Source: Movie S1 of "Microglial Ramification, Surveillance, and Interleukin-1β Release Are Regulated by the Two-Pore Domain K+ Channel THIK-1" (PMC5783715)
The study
The authors image and patch-clamp microglia, the brain's immune cells, in acute rodent hippocampal slices and in living mouse cortex, and test what a potassium channel, an ATP/ADP receptor and membrane potential do in process movement, cell shape and cytokine release.

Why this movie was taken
It is part of the basic description of microglia without applied damage or ATP. A microglial cell in a hippocampal slice from a rat (postnatal day 12) is labelled with isolectin B4-Alexa 594, a dye that also labels blood vessels, and filmed by two-photon microscopy at 34-36 °C. Three panels show the same field. Left: fluorescence, as a maximum intensity projection of a z-stack (2 µm steps). Middle: binarised version of the left panel. Right: cumulative plot, in which a pixel stays white once a process has entered it. The printed clock runs from 00:00 to 28:30 min; the 20 frames would be about 1.5 min apart if evenly spaced. Scale bar 10 µm.

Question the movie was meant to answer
Do the processes of an unstimulated microglial cell change over about half an hour, in what way, and how much area do they cover over time?

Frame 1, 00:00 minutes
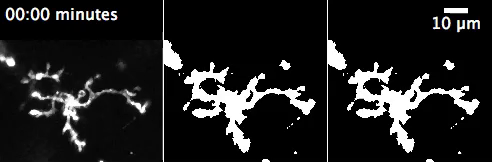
This microglial cell is a resident immune cell of the hippocampus, here surveying with nothing added to provoke it. Isolectin B4 binds galactose-containing sugars on its surface, so the label outlines the membrane of the soma and its processes. In other work, microglia in healthy tissue keep the soma nearly still while actin-driven processes extend and retract, sampling synapses, vessels and extracellular fluid. Such surveillance is usually distinguished from the directed outgrowth toward ATP or ADP that is driven by P2Y12 receptors. Potassium channels help hold the membrane potential negative, and the study asks how far process behaviour depends on that; this movie provides the undisturbed baseline.

The cell starts out ramified: several branched arms leave a compact soma and span roughly 50 µm, with one long, thin process forking at its far end. Many arms end in swollen or finely divided tips, probably the sites of active remodelling, and a small loop beside the soma may be a curled process or a phagocytic cup. The arms point in several directions, with no shared target evident. The bright body at the field's edge could be another microglial cell or a vessel. The cumulative map still matches the binarised cell, so any later difference will record newly explored territory.

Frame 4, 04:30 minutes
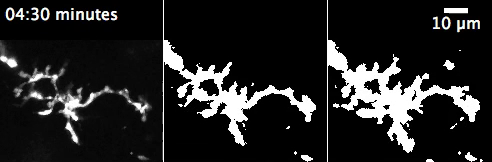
The microglial cell is surveying: its soma and main arms hold their places while the fine branches turn over within minutes. A branch on the upper arm grows outward by roughly 5 µm over the first 3 minutes, then draws back about half that distance in the next 1.5. A process rising from beside the soma meets the upper arm by 03:00, closing a ring in projection. Meanwhile the side branch on the long process thins, shortens and disappears, the arm below the soma briefly forks, becomes single again and shortens by about 3 µm, and new tips form on the arms nearest the vessel-like body. Growth and loss at opposite sides of one cell suggest local control of each tip, probably by actin assembly and disassembly, with no common attractant.

The binarised area at 04:30 is within 2% of its starting value, yet the cumulative map has grown by about 40%, chiefly around the arms nearest the vessel-like body. The cell therefore reaches new tissue by moving its branches, without enlarging. The loop beside the soma is gone by 01:30, so it was short-lived; nothing shows that it engulfed anything.

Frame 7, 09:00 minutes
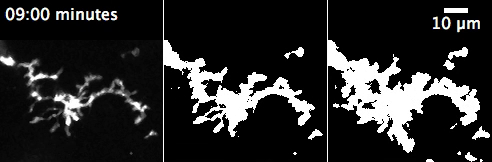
The microglial cell is still surveying, and its remodelling is now coarser: whole branches a few micrometres long are traded. The arm below the soma shortens by about 4 µm, half of it by 06:00, while the short process beside it, already a stub at 06:00, is followed by a fan of thin branches. One of these gains roughly 8 µm between 07:30 and 09:00, although a branch tilting into the imaged stack could exaggerate that speed. At the base of the long process, stubs become two fingers by 06:00 and then one longer, bent branch. The upper arm sends out a hooked process at 07:30 whose tip meets the edge of the vessel-like body by 09:00, in projection. Actin polymerisation at the tips probably drives this growth.

The strand joining the upper arm to the soma fades by 07:30 and is gone at 09:00, opening the ring; the upper arm stays connected through its other side. The strand either retracted or became too thin to detect.

The cumulative map gains as much as before, most beside the vessel-like body, along the long process and where the fan appeared. Small isolated pieces that shift nearby may be neighbouring cells' processes, and they add to the map's area.

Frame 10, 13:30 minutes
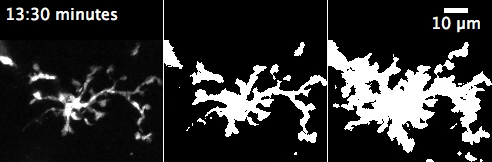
The microglial cell keeps surveying, but its activity shifts toward the long process and the soma flank beneath it. The fan of thin branches gives way at 10:30 to one process reaching about 5 µm farther; this then thins to faint fragments, which suggests withdrawal or thinning below detection. On the soma's opposite flank, a lobe resolves into fingers and then several short branches, some with swollen tips. At the far end of the long process, a fine tuft is followed by a branch extending about 6 µm farther in 1.5 minutes, probably by actin polymerisation.

A second distal branch joins one isolated piece by a faint link at 12:00 and stays joined, so that piece may be a part of this cell that had dipped out of the stack; contact with a neighbour's process would look the same. The upper arm's tip has left the vessel-like body by 10:30, so that meeting was brief. The arm's remaining link is lost by 12:00; its bright segment persists, so it may connect faintly, outside the stack, or belong to another cell.

The cumulative map gains about 245 µm², as fast as before, mainly under the long process, at its end and around the upright branches near the soma. Over half of the area newly occupied at each step is still unvisited tissue.

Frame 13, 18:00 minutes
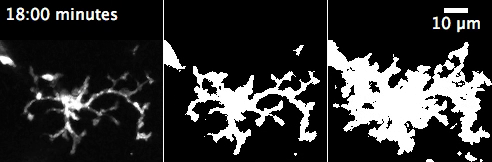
The microglial cell now reinvests in an arm it had earlier withdrawn, showing that retraction during surveillance is reversible. The arm below the soma, short and forked at 13:30, splits into lobes by 15:00, then into diverging branches; its tip gains roughly 8 µm by 18:00, probably through renewed actin polymerisation. The side arm nearest the vessel-like body lengthens and curls downward as the last fragments of the thin process disappear. An upright arm beside the soma retracts until 16:30, then partly regrows. Adjacent arms are therefore in different phases, again favouring local control over a common attractant.

The upper segment reconnects at one end by 15:00 and both by 16:30, so it probably belongs to this cell, with links hovering near detection. Another distal branch stretches toward an isolated piece and at 16:30 a faint, beaded strand runs between them; by 18:00 they are again several micrometres apart. The two met in projection, but whether this was contact with a neighbour or one process passing through the stack is unclear.

The cumulative map gains about 190 µm², roughly three quarters of the previous interval's gain, mainly beneath the long process, near that distal branch and beside the lower arm. By 18:00 about two thirds of newly occupied area had been visited before.

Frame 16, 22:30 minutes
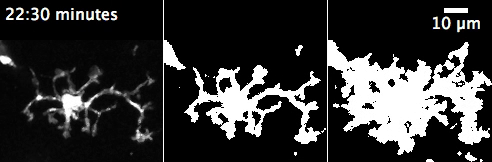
The microglial cell now withdraws the arm it had just rebuilt and reinvests elsewhere, so one arm can cycle through growth and loss within minutes. The arm below the soma loses its diverging branches and shortens by roughly 9 µm by 21:00, then regrows by about 3 µm with a lobed tip. Meanwhile the upright arm gains about 6 µm by 19:30, partly draws back, and ends at 22:30 in a faint, swollen head. Such broad tips may be actin-rich sheets; a phagocytic cup is possible, but no cargo is visible.

Two fingers descend from the process beside the soma by 21:00, and the side branch on the long process shrinks to a spur. A slender twig extends toward the vessel-like body without reaching it. The bright upper segment gives way by 19:30 to thinner branches, which by 21:00 form a new, curved ring; the ring could be overlap in projection.

The cumulative map gains only about 93 µm², half the previous interval's gain, mainly between the ring and the upright arm, at the new fingers and at the long process's end. The branches move no less than before; about three quarters of the area they newly occupy is tissue already surveyed.

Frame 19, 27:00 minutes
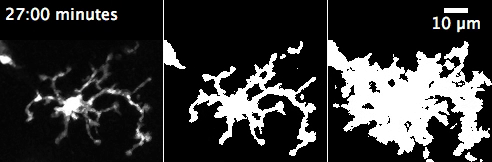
The microglial cell now converts a broad, swollen tip into thin branches, so the two tip forms may be interchangeable stages of exploration. The upright arm's swollen head advances by 24:00 and splits; its branches reach about 6 µm beyond the old tip by 25:30, then turn toward an isolated piece that is itself extending. At 27:00 a faint fragment lies between them, within about 2 µm of each. The piece could be a neighbour's process, but no stable contact is evident. The ring near the soma opens into one curled process and then a two-armed fork, showing it was not a closed cup.

A bulb-tipped branch on the short arm beside the soma disappears between 24:00 and 25:30, and the twig pointing toward the vessel-like body shrinks to a stub. The lower arm shortens by about 3 µm at 25:30, then regrows as much. The two lower fingers converge at 25:30 and separate again. Meanwhile the long process's end grows roughly 6 µm. Such simultaneous gains and losses fit local actin remodelling.

The cumulative map gains about 134 µm², more than in the previous interval, chiefly at the upright arm, the lower fingers and the long process's end, while the binarised cell stays ramified.

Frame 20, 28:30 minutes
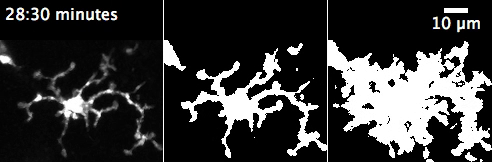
The microglial cell ends the movie still trading branches at the same pace, its soma in place and its arms ramified. The arm below the soma narrows and advances about 5 µm, ending in a swollen tip, while the neighbouring finger draws back by a similar distance and leaves only a speck. The curled side arm gains a bulb-tipped branch, and the long process's end splays into diverging tips. Actin assembly and disassembly, set locally at each tip, probably underlie this. The faint fragment between the upright arm's branches and the isolated piece is gone, leaving a gap of 4 to 5 µm, so their near approach did not become visible contact.

The cumulative map adds about 47 µm², chiefly beyond the lower arm and the long process's end. Over 28.5 minutes, this unstimulated cell covered about 2.4 times the largest area it occupied at any moment. Gains slowed as branches revisited ground, while turnover stayed constant: about a fifth of the binarised area was gained, and a fifth lost, every 1.5 minutes. The pattern fits undirected surveillance, but without manipulation it cannot show how much depends on the potassium channel or P2Y12.

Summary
This microglial cell surveys its surroundings by continually extending and retracting branches from a soma that stays in place, probably through local actin assembly and disassembly. At 00:00 it is already ramified. By 04:30 a branch on the upper arm has grown about 5 µm and partly withdrawn, while branches elsewhere are lost. By 09:00 the arm below the soma has shortened, a fan of thin branches has appeared beside it, and a process from the upper arm briefly meets the vessel-like body. The fan dwindles by 13:30. The lower arm regrows by 18:00, shortens by 21:00 and extends again by 28:30. The upright arm ends in a swollen head at 22:30, which splits into branches by 25:30. Neighbouring arms are often in opposite phases, and no shared target or lasting convergence appears, so the movement looks undirected. In other work, surveillance depends on potassium conductance and the membrane potential it sets (PMC8545484), although brief optogenetic depolarisation hardly changed baseline motility (PMC7798195); this movie shows only the undisturbed behaviour.

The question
Yes: processes of this cell, with no damage or ATP applied, change between every pair of frames, by extension, retraction, branching and tip reshaping, often by several micrometres in 1.5–3 minutes. About a fifth of the binarised area is gained and a fifth lost at each step, from start to end. The cell stays ramified, yet the cumulative map grows from about 570 to 1,750 µm², 3.1 times its starting area. It gains about 80 µm² per 1.5 minutes until 13:30, 63 until 18:00, then 30–50. Turnover does not fall, so the map slows because branches increasingly revisit ground.

The movie answers clearly for this cell's behaviour, and less exactly for its area. The projection flattens depth, binarising widens thin processes, the field cuts off some tips, and the map includes the vessel-like body and isolated pieces. One cell cannot establish what is typical, and slicing itself may stimulate microglia.

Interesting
First, the long process keeps its arched shaft throughout while its side branches and tips turn over. Stable microtubules could support the shaft and actin the tips. In hippocampal slices, cytochalasin D nearly abolished surveillance whereas vinblastine, which depolymerises microtubules, did not affect it in the recorded period (PMC12993954). That supports actin for the tips; the shaft's support remains a guess, which longer microtubule disruption with shaft imaging would test.

Second, a round gap about 3 µm across near the soma is encircled by curved processes at 21:00 and 22:30 but never entered by 28:30. A neurite or other obstacle might fill it, but chance could also spare so small a patch. The space under the arch is less telling: branches invade it after 09:00, and what remains is open to unvisited tissue below. Confidence is low; labelling neurons and filming longer would help.

Third, the soma brightens and its bright area enlarges from about 09:00 to 22:30, then stays bright, while the arms and vessel-like body dim. The cell may be internalising lectin, or membrane may be redistributing; bleaching combined with drift in depth could also contribute. The change is clear, not its cause. A cytosolic reporter mouse imaged without lectin, with whole-volume measurement, would separate these.

